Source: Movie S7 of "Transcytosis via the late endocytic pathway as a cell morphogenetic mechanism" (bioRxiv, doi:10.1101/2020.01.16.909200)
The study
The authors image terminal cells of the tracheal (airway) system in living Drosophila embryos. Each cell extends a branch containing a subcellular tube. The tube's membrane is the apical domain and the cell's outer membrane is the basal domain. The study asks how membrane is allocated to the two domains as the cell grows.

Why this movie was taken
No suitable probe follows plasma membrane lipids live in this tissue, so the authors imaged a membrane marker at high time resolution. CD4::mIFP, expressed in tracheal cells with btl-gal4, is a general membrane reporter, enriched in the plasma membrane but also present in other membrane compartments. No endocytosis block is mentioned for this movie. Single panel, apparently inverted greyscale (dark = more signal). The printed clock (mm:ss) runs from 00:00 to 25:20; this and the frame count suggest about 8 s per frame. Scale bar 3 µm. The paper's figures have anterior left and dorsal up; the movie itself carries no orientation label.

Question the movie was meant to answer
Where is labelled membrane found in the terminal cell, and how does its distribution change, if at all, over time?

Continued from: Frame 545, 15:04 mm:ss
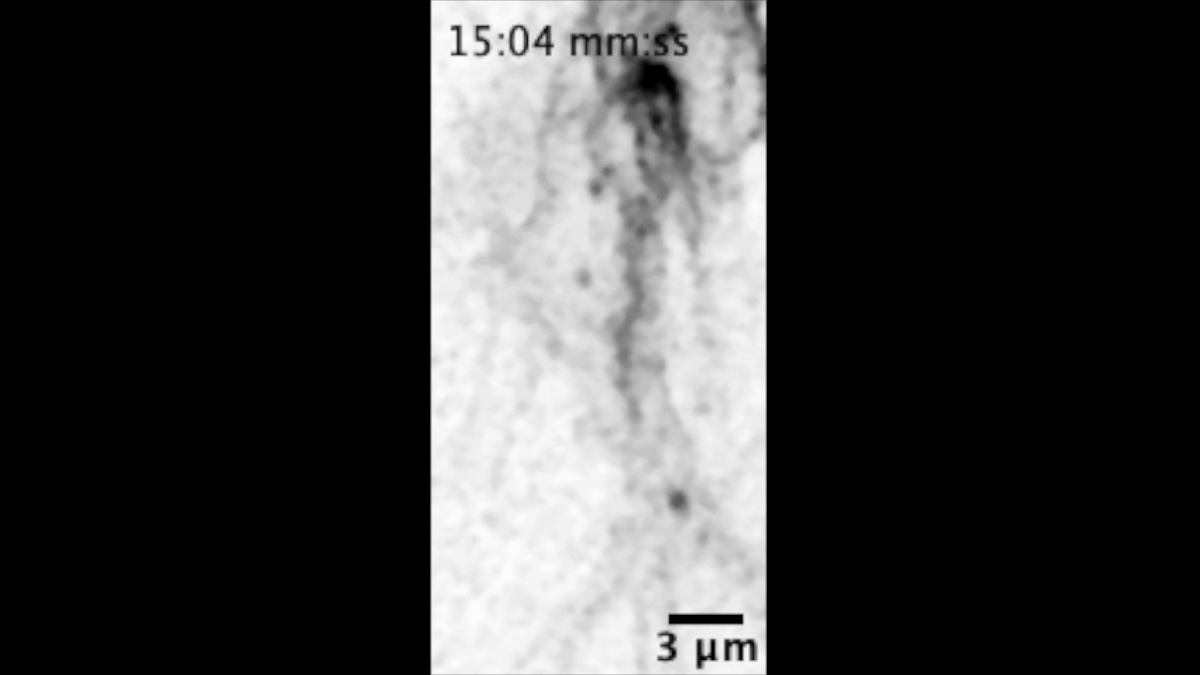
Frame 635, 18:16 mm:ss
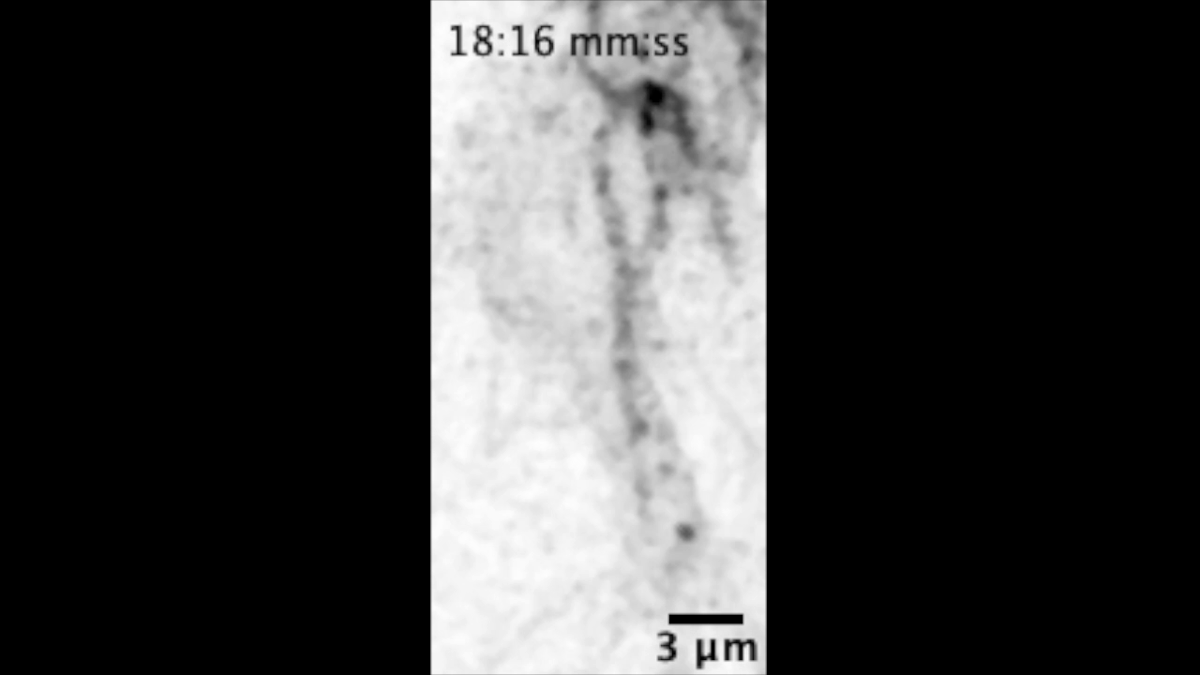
The cell extends its internal membrane tract toward the tip, unevenly, as the dense mass thins out. At 15:12 a thin strand already curves to the tip punctum, then fades; by 18:16 the well-labelled, beaded part reaches about 4 µm farther than at 15:04. Over the same minutes the mass resolves from a streaked fan into a compact core with two prongs around a paler centre. This fits membrane passing from the mass into the tract, perhaps along a growing tube, but a focal shift could mimic both changes and no bulk flow is seen.

The inward-moving punctum beside the tract comes within about 1 µm of the tethered one at 15:28, and only one is seen by 16:00, so they may have merged. That punctum is later released: between 16:48 and 17:04 it runs about 2.3 µm tipward (roughly 0.14 µm/s), pauses, and is gone by 17:44. Tethering followed by a sudden run suggests a switchable link to a motor.

The tip punctum moves out, slips back about 1.4 µm between 15:52 and 16:24, and ends about 1.3 µm farther out than at 15:04. The oval stays recognisable at 15:20, 16:08 and 18:16, so a lasting fork in the scaffold seems likely.

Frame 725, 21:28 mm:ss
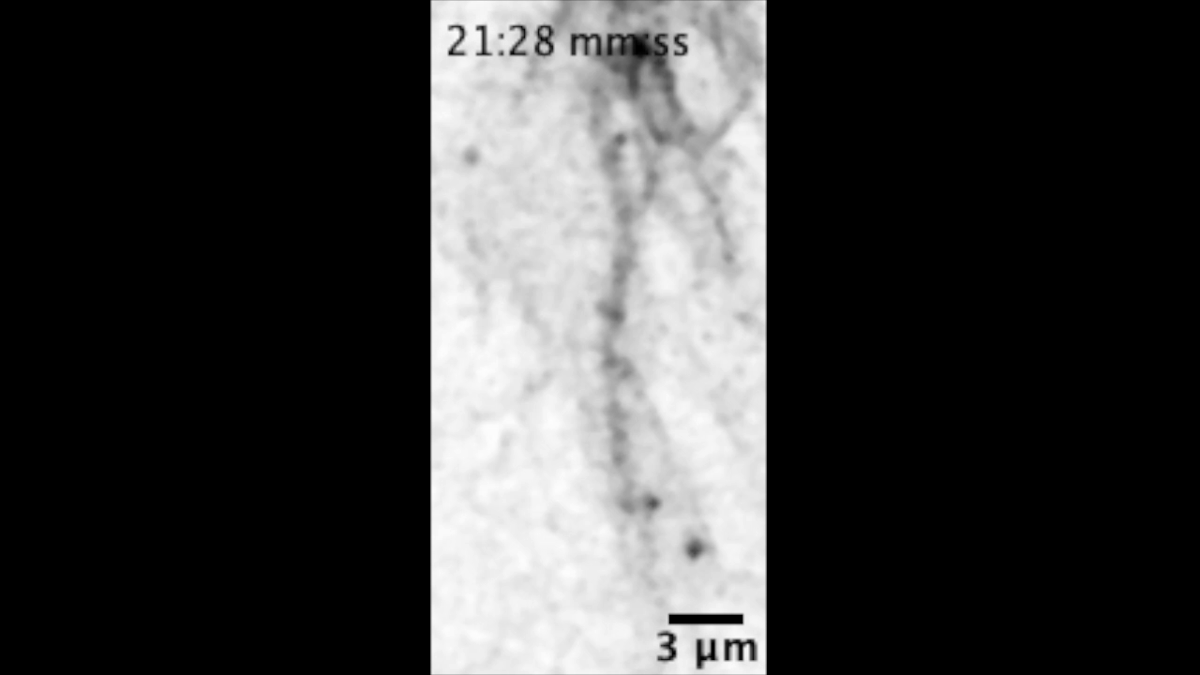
The cell sends a vesicle or endosome to its basal edge and then brings it back. A dense punctum crosses the cell body well away from the tract from 19:20, reaches the outer margin by about 20:08–20:24 and follows it to a filopodial base by 20:56, covering about 5 µm at roughly 0.06 µm/s. It then reverses and retraces the margin, moving about 5.6 µm in 24 s to 21:20 (roughly 0.23 µm/s). A fainter punctum lies nearly 5 µm farther back at 21:28 and may be the same one. The return is several times faster than the outward leg, which favours active, probably microtubule-based, retrograde transport. The visit could deliver or collect basal membrane, but neither fusion nor uptake is visible.

The dense mass condenses at 19:52, then opens into two limbs meeting at a point continuous with thin strands. This reversal weakens the earlier idea that its thinning meant lasting transfer into the tract. Mass and fork also lie about 2 µm farther from the tip, probably through cell movement or drift, while the tip punctum stays nearly put.

A second punctum comes within about 1 µm of the tip punctum at 19:52 without merging. By 21:28 one touches the tract's end, so this may be an exchange site.

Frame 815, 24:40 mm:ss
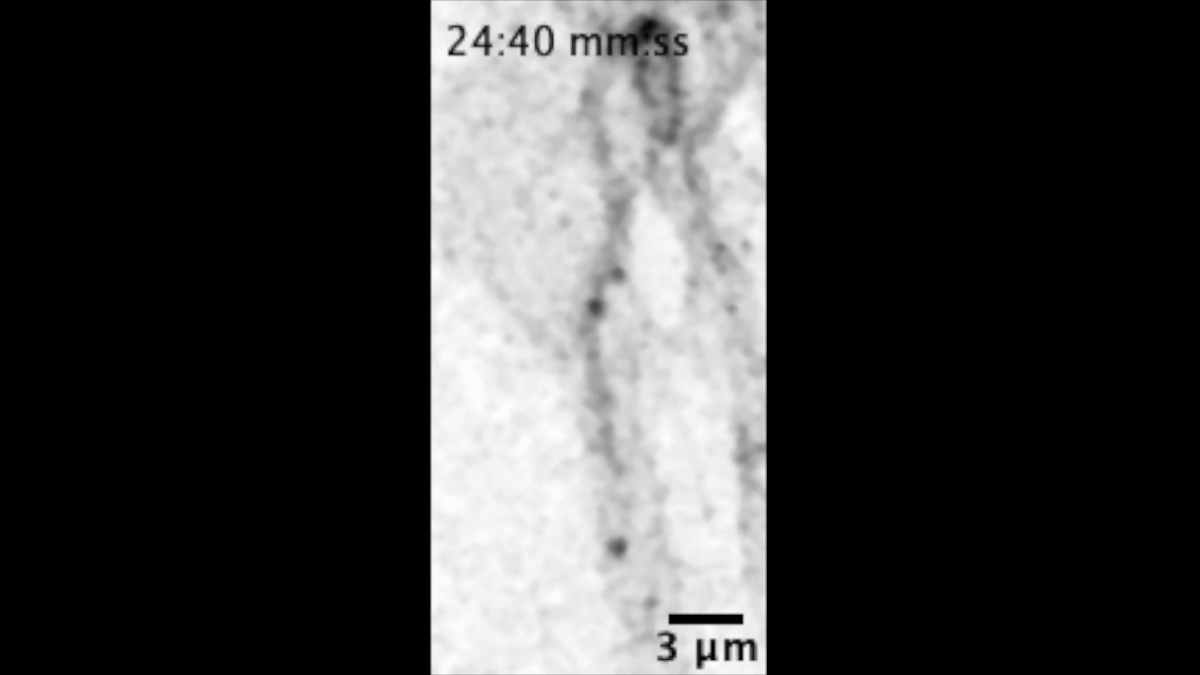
The cell shuttles puncta back and forth along the start of the shared tract, so traffic between mass and tract is not one-way. By 22:32 material gathers where the mass's limbs meet, with a punctum just beyond on the strand into the tract. From 23:04 to 23:20 a punctum sits about 4 µm farther out, but one also lies near the fork at 22:56, so whether it is the same is uncertain. It then appears to return nearly 3 µm by 23:52 and head outward again, about 2.6 µm, by 24:40. Meanwhile another punctum beside the tract moves about 2.3 µm toward the mass from 23:28 to 23:52 and joins the strand. Such reversals fit opposing microtubule motors. The node breaks into ring-like profiles, and the mass ends as an elongated, closed loop, fitting a remodelling tubulo-vesicular compartment or tube membrane.

At the tip, two puncta approach to about 1.3 µm by 22:56 but stay separate. The outer one then fades yet persists. The inner one has another beside it at 23:36, and a single dense punctum replaces that pair by 24:00–24:08, probably by fusion.

A second beaded strand lengthens on the partner side, across spaces as pale as the cell's surroundings. Stalk cells line up behind the tip of a dorsal branch (PMC5117212), so this strand probably belongs to a neighbouring tracheal cell, though refocusing could reveal it. Delivery to either domain remains unproven.

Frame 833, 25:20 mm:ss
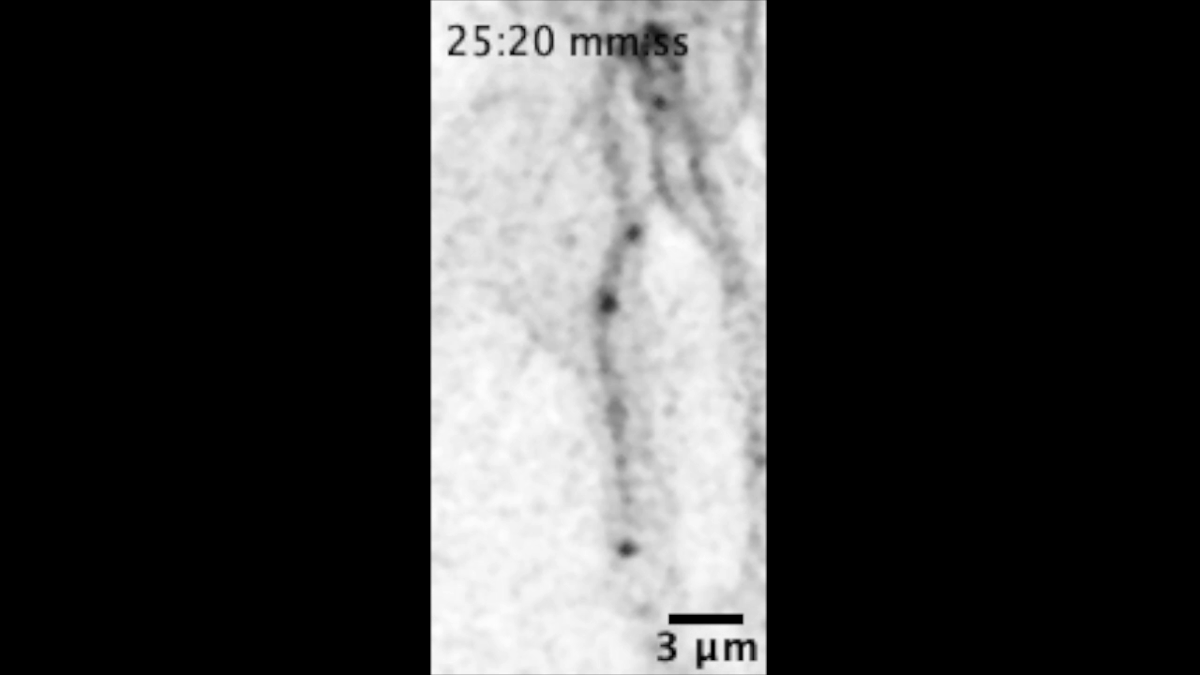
The cell ends the movie with its internal tract linked to the dense punctum near its end, though not to its farthest cargo. By 24:56 a thin, beaded strand has bridged the roughly 3 µm that separated them, and this punctum, probably the product of the earlier merger, sits at the strand's end, having moved little. The older outer punctum persists faintly about 2.5 µm farther toward the tip. Such rapid filling suggests membrane spreading along an existing scaffold, though refocusing could also reveal it.

Nearer the mass, two adjacent puncta shift less than 1 µm outward by 24:48, give way to one diffuse swelling, then to a single dense punctum by 25:12–25:20. This fits fusion or clustering. Another punctum appears at the fork by 24:56 and creeps outward about 0.7 µm. The mass's closed loop stretches by 25:04, then opens into strands running along the partner side, so the loop was transient.

Over 25 minutes, labelled membrane stays concentrated in dynamic internal compartments, with only faint outlines at the cell surface. Traffic runs both ways; net transfer between apical and basal domains remains unproven.

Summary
The terminal cell must enlarge its basal surface and its internal apical tube together, so membrane has to be supplied to both. At 00:00 CD4::mIFP is concentrated in a dense mass at the apex of two beaded tracts, while the cell outline and filopodia are faint. Only one tract runs through the filopodia-bearing cell; the other lies partly beyond a gap as unlabelled as the surroundings, so it probably belongs at least in part to a neighbouring tracheal cell. From 01:04 to 08:40 the tracts repeatedly thin, bead and refill along nearly the same course, suggesting a lasting scaffold, probably the tube or microtubules. Puncta pause, advance and reverse beside them; one stays docked near the tract's start for about nine minutes, then runs tipward (16:48–17:04). By 11:52 two strands join into one shared tract around an oval of cytoplasm-like brightness. The mass loosens by 15:04, and the tract lengthens by about 4 µm by 18:16. A punctum visits the basal edge (19:20–20:56) and returns faster than it came (20:56–21:20). Others shuttle along the tract's start (22:24–24:40). By 25:20 a beaded strand reaches a dense punctum near the tip, and the mass is paler. Label in the cell body also fades by roughly 60%, mostly before 15:00, so bleaching, focal change and drift toward the field's edge explain part of that loss.

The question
The movie answers this partly. Labelled membrane lies faintly at the basal surface and filopodia (00:00), and strongly in an internal mass, beaded tracts and puncta, including some at or ahead of the tract's end (04:16, 08:40, 18:16, 25:20). The distribution clearly changes within seconds to minutes: tracts refill (08:40), the main tract extends (18:16, 25:20), puncta move both ways (04:56, 15:04, 21:20, 23:52), and the mass becomes less prominent. Which tract membrane is apical remains an inference, because no apical marker is shown; tubes in other work start at the contact with the stalk cell (PMC7661041), which would place the mass at the tube's base. The round trip to the basal edge (19:20–21:20) is compatible with exchange, but uptake, fusion and net basal-to-apical transfer are not shown.

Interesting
1. Compact puncta recur near or beyond the main tract's end (04:16–25:20), and at least one apparent merger replaces the dense one there (23:36–24:08). They could be late endosomes serving as a membrane station for tube growth; in a companion movie of the study, CD4 puncta ahead of the tube carry the apical protein Par3. The recurrence is fairly certain; their identity and continuity are not. Test: co-image Rab7 and an apical marker, then ablate the punctum and measure tube extension.

2. The dense mass unfolds, condenses and finally pales while the main tract lengthens. It could be apical membrane at the contact between terminal and stalk cells, acting as a reserve for the tube. Confidence is low to moderate, because it re-condensed at 19:52, bleaching and focus contribute, and its cell of origin is not marked. Test: label the terminal cell alone, photoconvert a membrane reporter in the mass, and follow it in volumes.

3. A punctum travels to a filopodial base slowly (about 0.06 µm/s) and returns at about 0.23 µm/s (19:20–21:20). It could be collecting basal membrane for inward transport. The track is fairly sure to 21:20; cargo and pickup are guesses. Test: pulse-label the basal surface, image it with Rab5 and microtubules, and ask whether blocking dynein abolishes the fast return.

